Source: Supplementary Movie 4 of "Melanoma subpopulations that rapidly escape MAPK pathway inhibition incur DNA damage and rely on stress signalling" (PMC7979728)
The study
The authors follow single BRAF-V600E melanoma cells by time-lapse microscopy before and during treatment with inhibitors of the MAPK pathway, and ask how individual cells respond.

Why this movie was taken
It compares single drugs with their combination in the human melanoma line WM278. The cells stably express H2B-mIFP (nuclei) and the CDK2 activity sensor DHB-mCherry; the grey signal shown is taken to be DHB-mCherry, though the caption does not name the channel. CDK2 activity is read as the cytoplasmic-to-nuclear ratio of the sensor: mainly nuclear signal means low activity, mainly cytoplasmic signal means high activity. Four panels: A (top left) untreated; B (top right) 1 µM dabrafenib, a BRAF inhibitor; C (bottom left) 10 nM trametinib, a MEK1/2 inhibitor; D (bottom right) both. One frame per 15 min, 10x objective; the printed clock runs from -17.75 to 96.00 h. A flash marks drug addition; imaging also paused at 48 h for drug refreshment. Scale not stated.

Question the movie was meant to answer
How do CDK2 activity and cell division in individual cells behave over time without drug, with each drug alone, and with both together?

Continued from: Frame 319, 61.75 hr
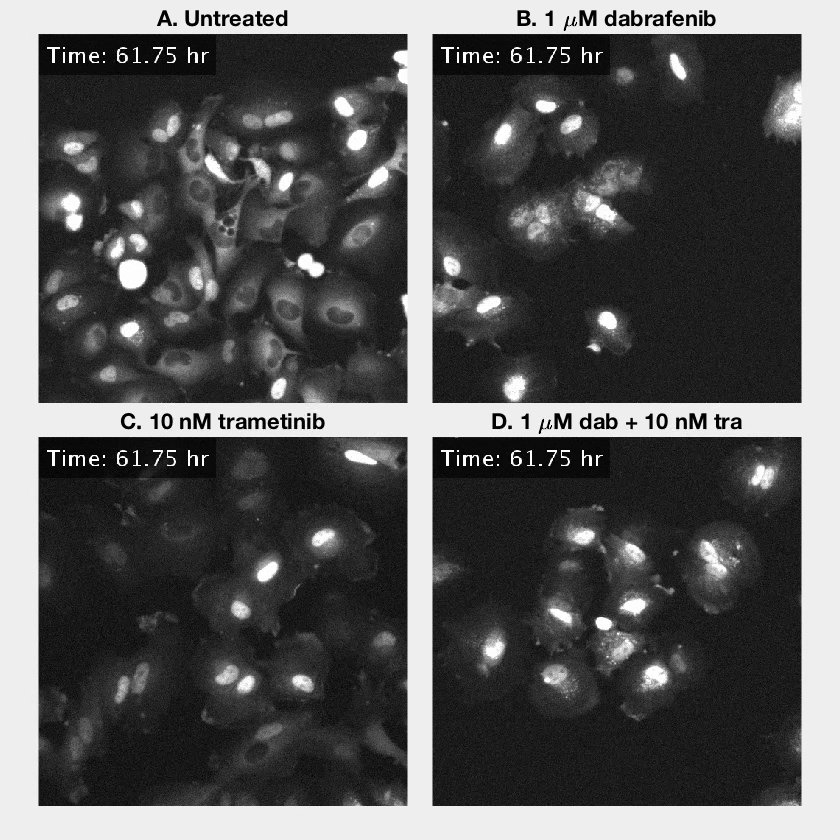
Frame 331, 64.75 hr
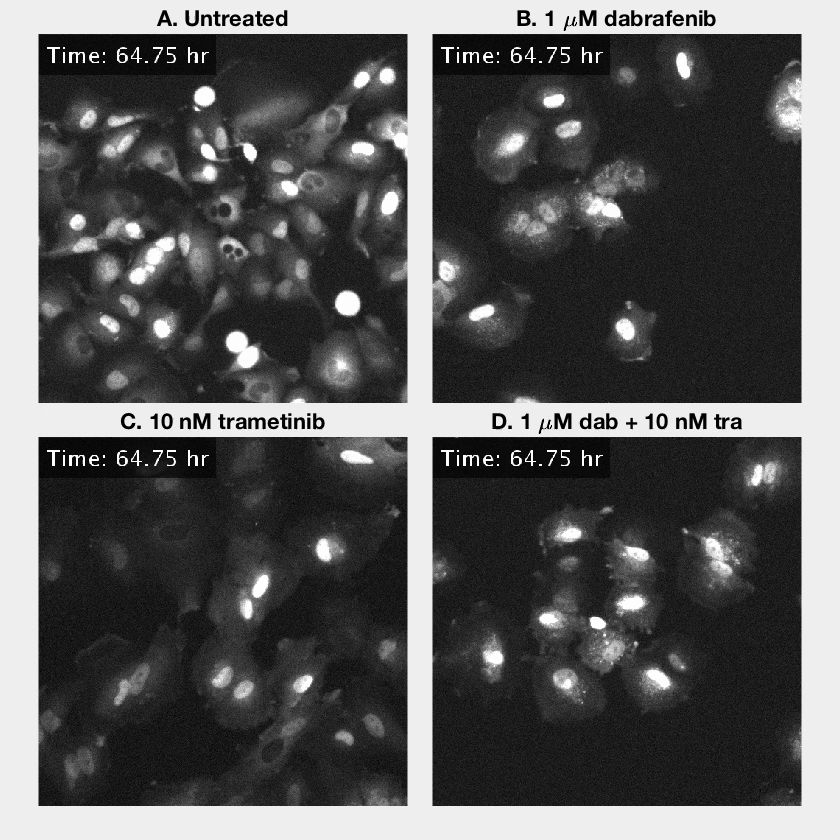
Without drug, high CDK2 keeps leading into mitosis, and two unusual untreated cells now show what happened to their contents. The cell with dark compartments rounded by 62.25 h with these still sharply visible, then gave two cells by 64.25 h, each carrying some. Surviving a mitosis in which the sensor mixed elsewhere further favours vacuoles, shared between daughters, over micronuclei. The rounded binucleate cell broke into several bright lobes from about 62.75 h and now lies in a row of roughly four; it probably divided, perhaps into more than two products, though neighbours crowd it. Nearby, sensor-excluding cells rounded into uniform discs and split into pairs within about an hour.

Under trametinib, the wedge-like bodies have re-spread into two nuclear-sensor cells, completing a path from low CDK2 through re-entry and division to reset, all under drug. Another cell still excludes DHB, as does a large, faint one that held DHB in its nucleus until about 54 h, so escape continues in a minority.

Combination cells stay nuclear without mitoses, consistent with continued arrest. Dabrafenib cells do too, except one partly out of view at the border, whose nucleus is darker than its cytoplasm from about 62.5 h; its history is unknown.

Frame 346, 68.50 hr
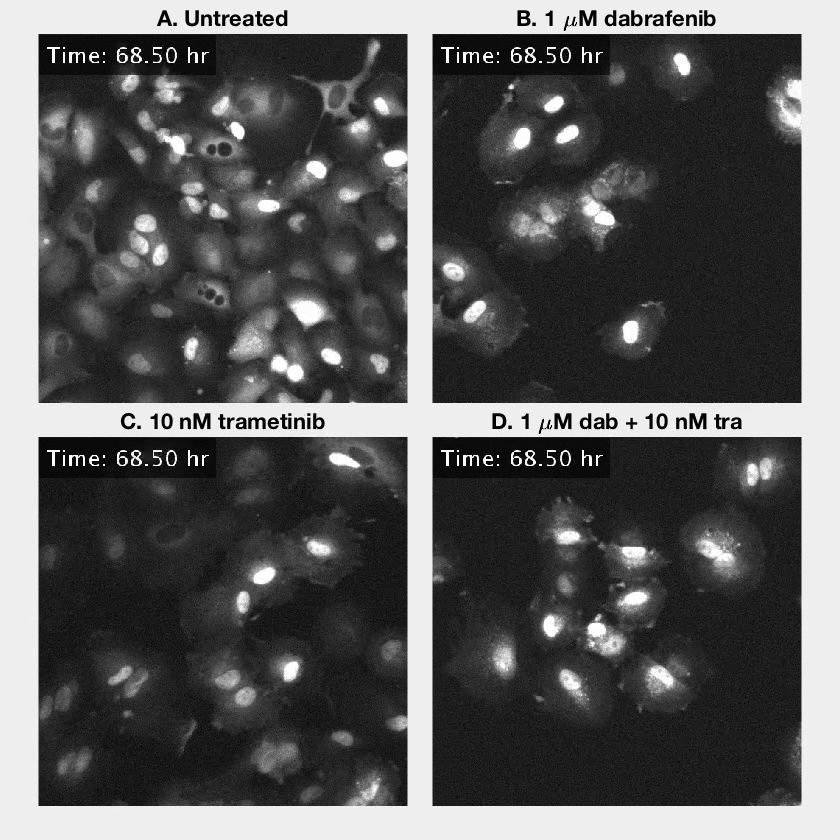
Without drug, WM278 cells keep turning over from high CDK2 to mitosis and reset. The row of four bright lobes left by the rounded binucleate cell re-formed by 66.75 h as a cluster of four nuclei retaining DHB. This favours division with CDK2 reset over cell death, but whether these nuclei share cytoplasm or include neighbours' nuclei is unclear. One round cell apparently stayed rounded for about three hours before two compact bodies replaced it by 68.5 h, suggesting a slow mitosis, while others gave pairs within an hour. Both vacuole-bearing cells have re-spread with sharp vacuoles, so this load has not visibly harmed them.

Under trametinib, the spread cell that excluded DHB contracted around 67.75 h and its place now holds a compact, lumpy body. It has probably entered or just completed mitosis, though no separate daughters are resolved. The large, faint cell still shows high CDK2.

Dabrafenib and combination cells mostly keep DHB nuclear without clear mitoses, so arrest persists.

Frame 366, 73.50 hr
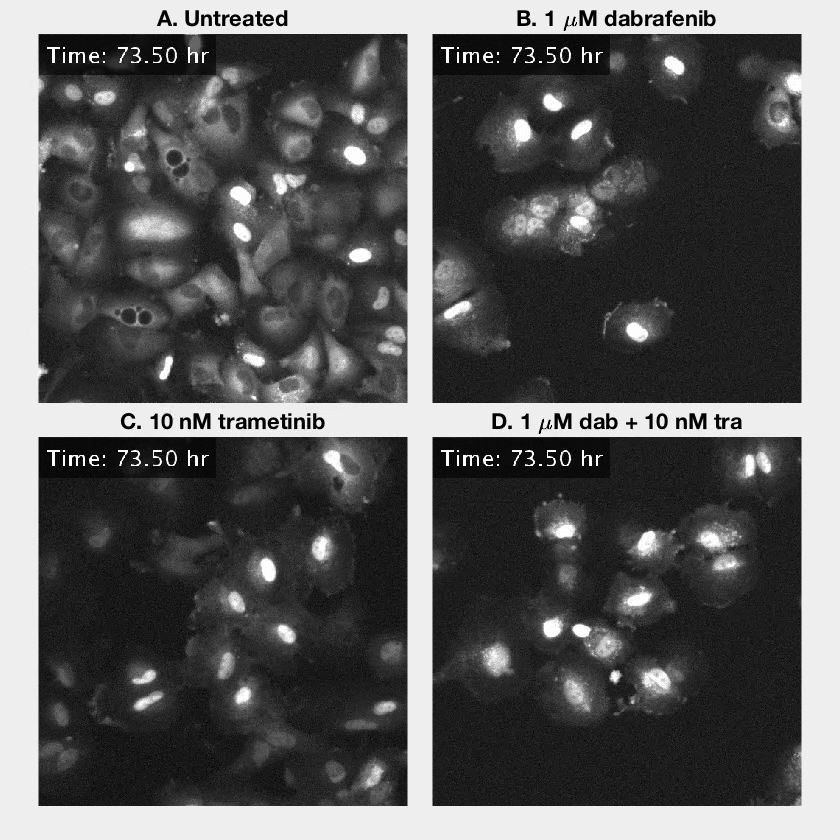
Untreated cells are rebuilding CDK2 activity after the mitotic burst, and the four-nucleus cluster now shows it was one cell. Its nuclei lost DHB together from 69.25 h, and by 70.25 h a single spindle-shaped body held nearly even signal. That favours shared cytoplasm after failed cytokinesis, with all nuclei responding to the same rising kinase activity, although CDK2 has reached only an intermediate level. The vacuoles in both cells have enlarged, probably by swelling or fusion.

Under trametinib, further escapees reach mitosis. The large, faint cell, which emptied its nucleus only after about 54 h of drug, still excluded DHB at 71 h, became a disc by 72.75 h and is now spreading irregularly, consistent with mitotic exit, though daughters are not resolved. The earlier lumpy body has given way to faint nuclear-sensor cells, supporting its division.

Dabrafenib is probably leaking again: a cell in the group at one border excludes DHB from about 70 h, and a cell at the opposite border has lost nuclear contrast, though immigration or overlap could explain either. Combination cells remain mostly nuclear; one two-nucleus patch separated without visible mitosis, so it was probably two touching cells.

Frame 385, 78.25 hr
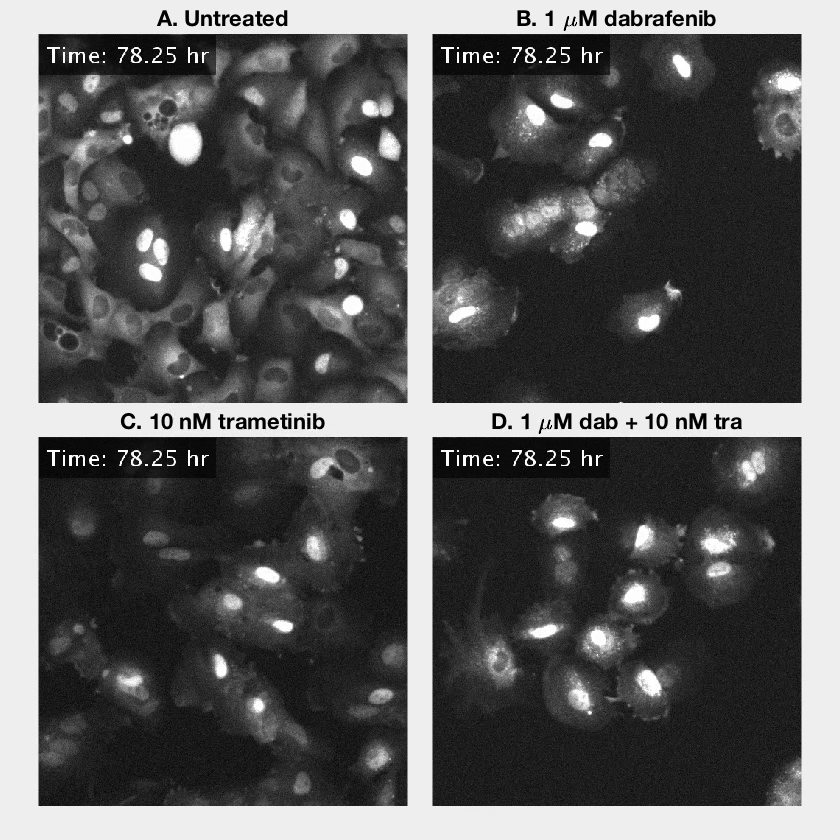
CDK2 activity is still driving untreated cells into mitosis, and high-CDK2 cells persist under single drugs. A large untreated binucleate cell beside one vacuolated cell kept DHB out of both nuclei, then rounded into one bright disc between 77.5 and 78.25 h, probably entering mitosis. The other multinucleate cell regained strong nuclear DHB by 75 h without visible rounding. My reading of steadily rising CDK2 there now looks doubtful: a transient rise is possible, but a contracted, out-of-focus cell could also have blurred its nuclei. Three nuclei are now resolved; fusion or overlap could explain the fourth.

Under trametinib, the irregularly spreading cell has been replaced by two faint nuclear-sensor cells, supporting division. Under dabrafenib, the edge cell still excludes DHB. A resident cell lost nuclear contrast at 74.5-76 h but regained it, so a brief flattening of contrast alone is not re-entry.

In the combination, one resident cell has apparently re-entered. It had kept DHB in its nucleus at nearly every time since about 20 h; the contrast weakened from 72.5 h and reversed by 77.5 h, when cytoplasm beside the nucleus became about 1.5 times brighter than the nucleus. It now extends long processes. Its neighbours stay nuclear; division is not visible.

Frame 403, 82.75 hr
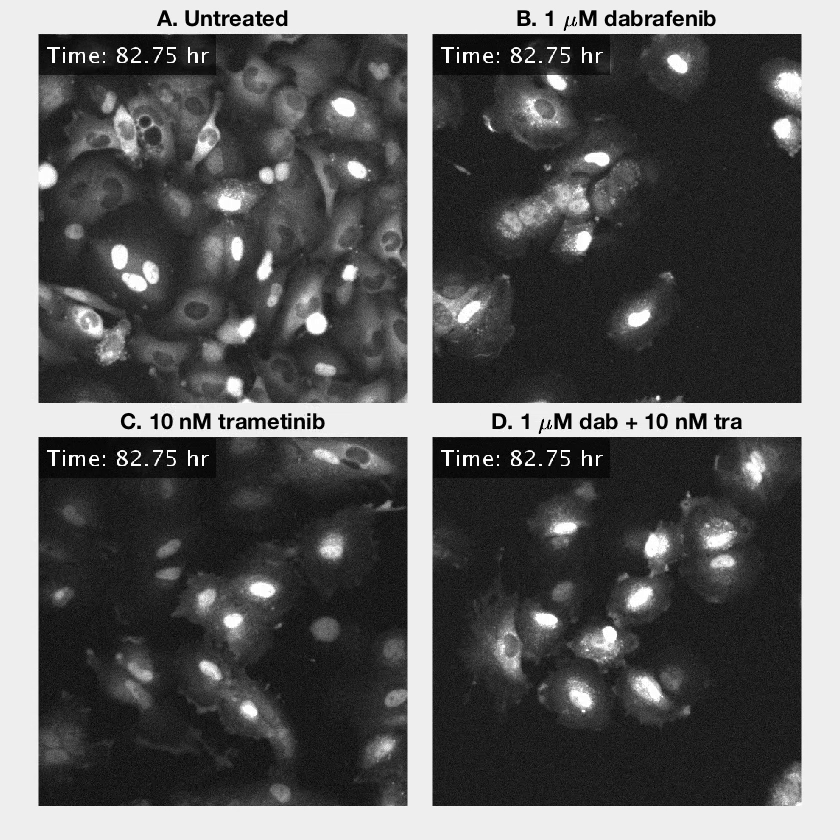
Some cells have now rebuilt CDK2 activity under dabrafenib, and one has probably carried it into mitosis. The edge cell kept DHB out of its nucleus until about 80.5 h, a bright disc occupied its place at 81.25-82.5 h, and a compact bright body remains; two daughters are not resolved at the panel border. More telling, the resident cell near the top, followed continuously, held DHB in its nucleus until 79 h, lost the contrast by 80 h and clearly excludes it by 82 h. That is re-entry from low CDK2 under drug, not leftover commitment, probably through restored cyclin D-CDK4/6 signalling; in some other BRAF-mutant lines ERK activity rebounds under a BRAF inhibitor while a minority keep cycling (PMC2883709).

Under trametinib, a faint sensor-excluding cell became a uniform disc, probably entering mitosis, while the upper cell stays high. In the combination, the long-process cell has kept its nucleus darker than the adjacent cytoplasm ever since 77.5 h, so its re-entry is sustained rather than a flicker; most others stay low, without clear mitoses.

The untreated binucleate cell's disc gave way to several wedge-shaped cells by 79.75 h, supporting division, while the trinucleate cell remains at low CDK2.

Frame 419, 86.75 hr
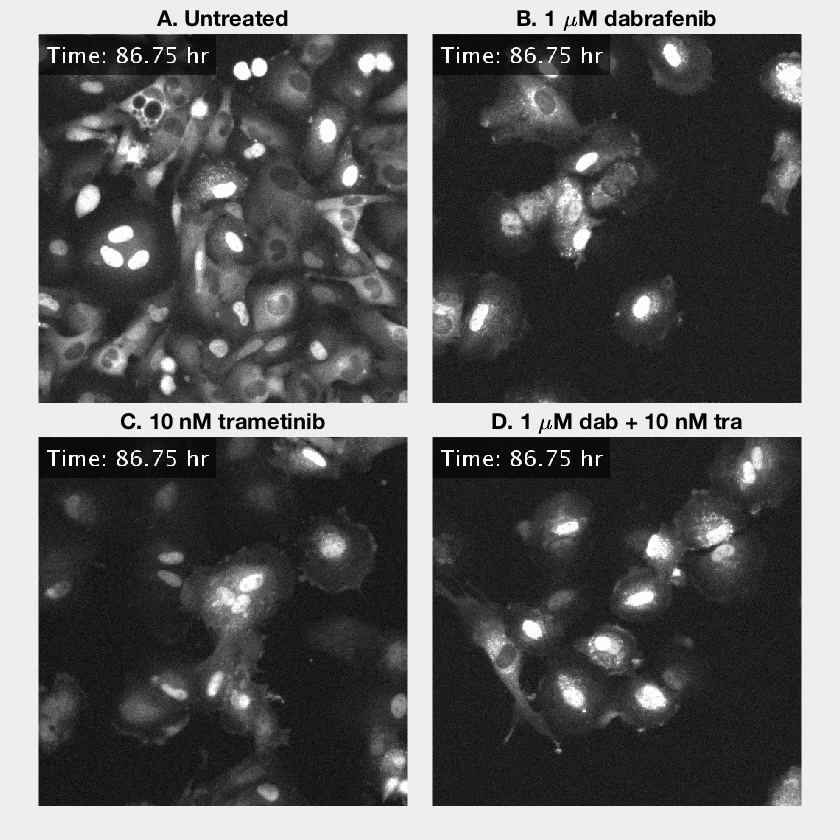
Under single drugs, some cells keep completing the cycle that restored CDK2 activity started. In the trametinib panel, the faint cell that became a disc at 82-83 h showed two lobes at 83.5 h and two separating bodies by 84.5 h, so it divided; both then dimmed into faint, spread patches. The upper high-CDK2 cell excluded DHB before a large bright rounded body filled its place at 86 h; by 86.75 h that had become patchy, spreading material, probably mitotic exit, though daughters are unresolved at the border. Under dabrafenib, the compact edge body has re-spread, favouring survival after mitosis over death. The resident high-CDK2 cell stays sensor-excluding and spread, so its re-entry is sustained, and a cell at the opposite border shows a dark nucleus from about 84.25 h.

In the combination, the long-process cell stretched further and kept its nucleus dark throughout, so its CDK2 stays high. It has not rounded, and its neighbours stay nuclear: dual blockade probably makes escape rarer, not impossible.

Untreated high-CDK2 cells, including the vacuolated cell's neighbour, rounded and split into pairs within about an hour. The trinucleate cell stays at low CDK2.

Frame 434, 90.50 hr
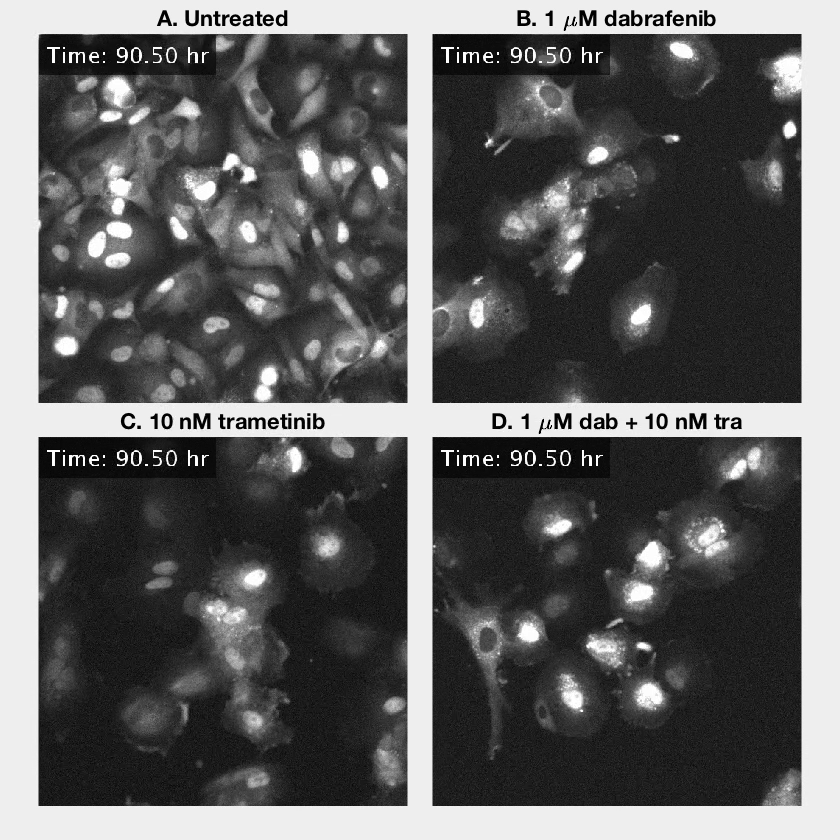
Without drug, WM278 cells still run the whole CDK2 programme, and one can be followed through it. A large, spread untreated cell excluded DHB until 88 h, became a uniform disc by 88.75 h and an elongated pair by 89.25 h; two nuclear-sensor cells now lie there. Sensor mixing at envelope breakdown and CDK2 reset therefore occur within about two hours. The vacuolated cell, in contrast, rounded by 88 h and still looks round and bright, probably in a slow mitosis, perhaps hindered by its enlarged vacuoles. The trinucleate cell stays at low CDK2.

Under dabrafenib, the resident escapee still excludes DHB without rounding, and the border cell keeps its dark nucleus. Under trametinib, two nuclear-sensor cells near the upper cell's former place are probably its daughters, though the border hides their origin.

In the combination, the long-process cell partly retracted but kept its nucleus dark, so high CDK2 persists. It has not divided, and most neighbours remain low.

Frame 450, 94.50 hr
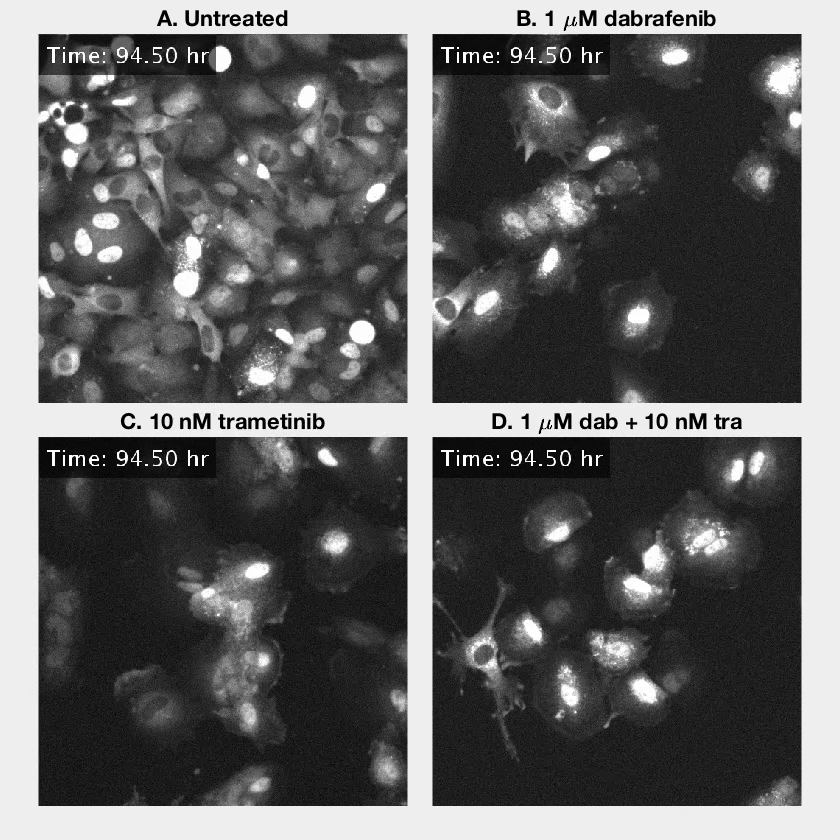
Without drug, WM278 cells are starting another round of CDK2 build-up: many spread or spindle-shaped untreated cells now exclude DHB, including several near the persistently low-CDK2 trinucleate cell, and a bright disc has newly rounded, probably for mitosis. Not every rounding means division. Beside the trinucleate cell, a ragged, blebbed-looking body at 92.5 h became a compact bright sphere by 93.25 h and has not split since, so apoptosis is more likely than mitosis, though an arrested mitosis is possible. The vacuolated cell's mitosis remains unresolved: bright bodies have appeared around it, but vacuole-filled material stays compact at the panel edge, so it may be failing.

Under dabrafenib, the resident escapee and the border cell keep high CDK2 without rounding. Under trametinib, one faint spread cell's nucleus now looks darker, possibly new re-entry. In the combination, the long-process cell shortened and branched, but its nucleus stays dark. Sustained CDK2 activity has not yet brought it to mitosis; its neighbours remain low.

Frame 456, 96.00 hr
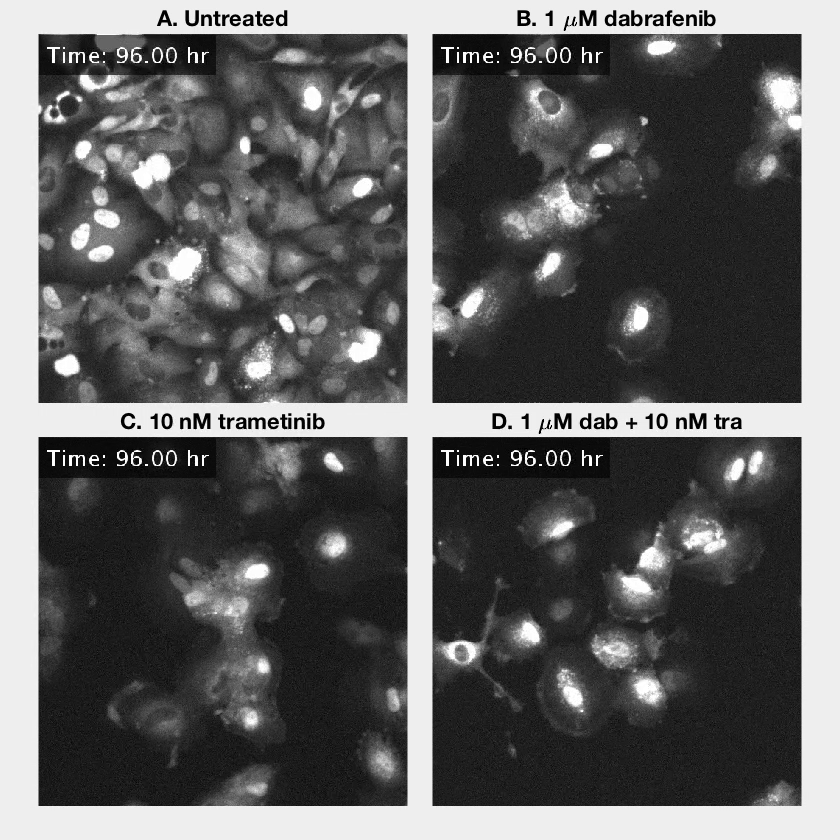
Another dabrafenib-treated cell now converts high CDK2 activity into division. The lower border cell excluded DHB at 94.5 h, became a bright rounded body by 94.75 h and gave two compact bodies around 95.5 h, now spreading without a dark nucleus; the border partly hides its daughters. The resident escapee stays high without rounding.

In the combination, the long-process cell withdrew several processes and compacted, but its sharply dark nucleus shows an intact envelope, so this is not yet mitosis. Its neighbours stay low. The possible new re-entry under trametinib remains ambiguous.

Untreated cells keep dividing: one sensor-excluding cell became a disc at 95.75 h and is already elongating. Another disc's place held three bodies, possibly a tripolar division or an included neighbour. The suspected apoptotic sphere merged in outline with an adjacent bright cell without splitting, further favouring death. Two vacuole-bearing cells are visible again, weakening my suggestion of failed mitosis.

At 96 h, escape is therefore evident under each single drug, with divisions, but under both it is limited here to one resident cell that has not divided.

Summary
BRAF-V600E drives MEK-ERK signalling, which in other work raises cyclin D and, through Rb and E2F, CDK2 activity. Before drug, WM278 cells were already mixed: some kept DHB nuclear, others excluded it, and mitosis reset the daughters. Cells already in cycle kept dividing early in treatment, and by 14.5 h most nuclei, even untreated ones, were bright. The conditions separated from about 28.75 h, as untreated cells rebuilt CDK2, divided repeatedly and crowded the field by 96 h, while most treated cells kept DHB nuclear. Under trametinib, high-CDK2 cells reappeared from about 42.5 h and several divided (57, 61-61.5, 68, 73-75 and 83.5 h). Under dabrafenib, one cell moved from nuclear to cytoplasmic DHB during treatment and divided at 35.5 h; high-CDK2 cells reappeared from about 62.5 h at the border and by 82 h in a resident cell, and a border cell divided near 95.5 h. In the combination, one resident cell reversed from low to high CDK2 at 77.5 h and stayed undivided to 96 h.

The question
The movie answers this largely by example. Untreated cells cycle through CDK2 rise, mitosis and reset (61.75, 78.25, 88-90.5 h). Each single drug silences CDK2 in most cells, but a minority regain it, and some divide. Re-entry from low CDK2 is directly followed in two trametinib cells (nuclear until 45.75 and 54 h, dividing at 61 and 73-75 h), one dabrafenib cell (nuclear until 79 h) and one combination cell (nuclear from about 20 to 72 h). The combination suppresses escape more fully: after a probable edge division at 18.5-19 h I saw no clear mitosis. Combined BRAF/MEK inhibition likewise suppressed escape in other BRAF-mutant lines (PMC2883709). One small field per condition, unequal cell numbers and border crossings prevent escape rates, and ERK activity is not reported here, so the cause of re-entry is not shown.

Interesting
The combination's escapee grew long, branching processes and stayed undivided for about 18 h. It may be in slow or stressed S/G2, or in a neural-crest-like, slowly dividing drug-adapted state described in another melanoma line, where ERK did not measurably recover (PMC5248573). The CDK2 reversal is measured; its meaning is a guess from one cell. EdU, γH2AX, phospho-ERK and NGFR staining after imaging would test it.

Many dabrafenib and combination cells show bright perinuclear grains (61.75-96 h), but so do a few untreated cells with persistently nuclear DHB from about 80 h. The grains may therefore accompany long low-CDK2 arrest rather than the drugs. The sensor may be collecting in lysosomes through autophagy; I am moderately sure of the grains but not the cause. LysoTracker, and autophagy inhibition, would test this.

An untreated cell with three nuclei kept CDK2 low from about 75 to 96 h, whereas a binucleate neighbour apparently divided. Extra centrosomes after failed cytokinesis can activate p53-p21 arrest in other cells (PMC5287111), while cancer lines can bypass Hippo activation (PMC5349991). The low state is clear; the cause is speculative. p21 and YAP staining after induced cytokinesis failure would test it.

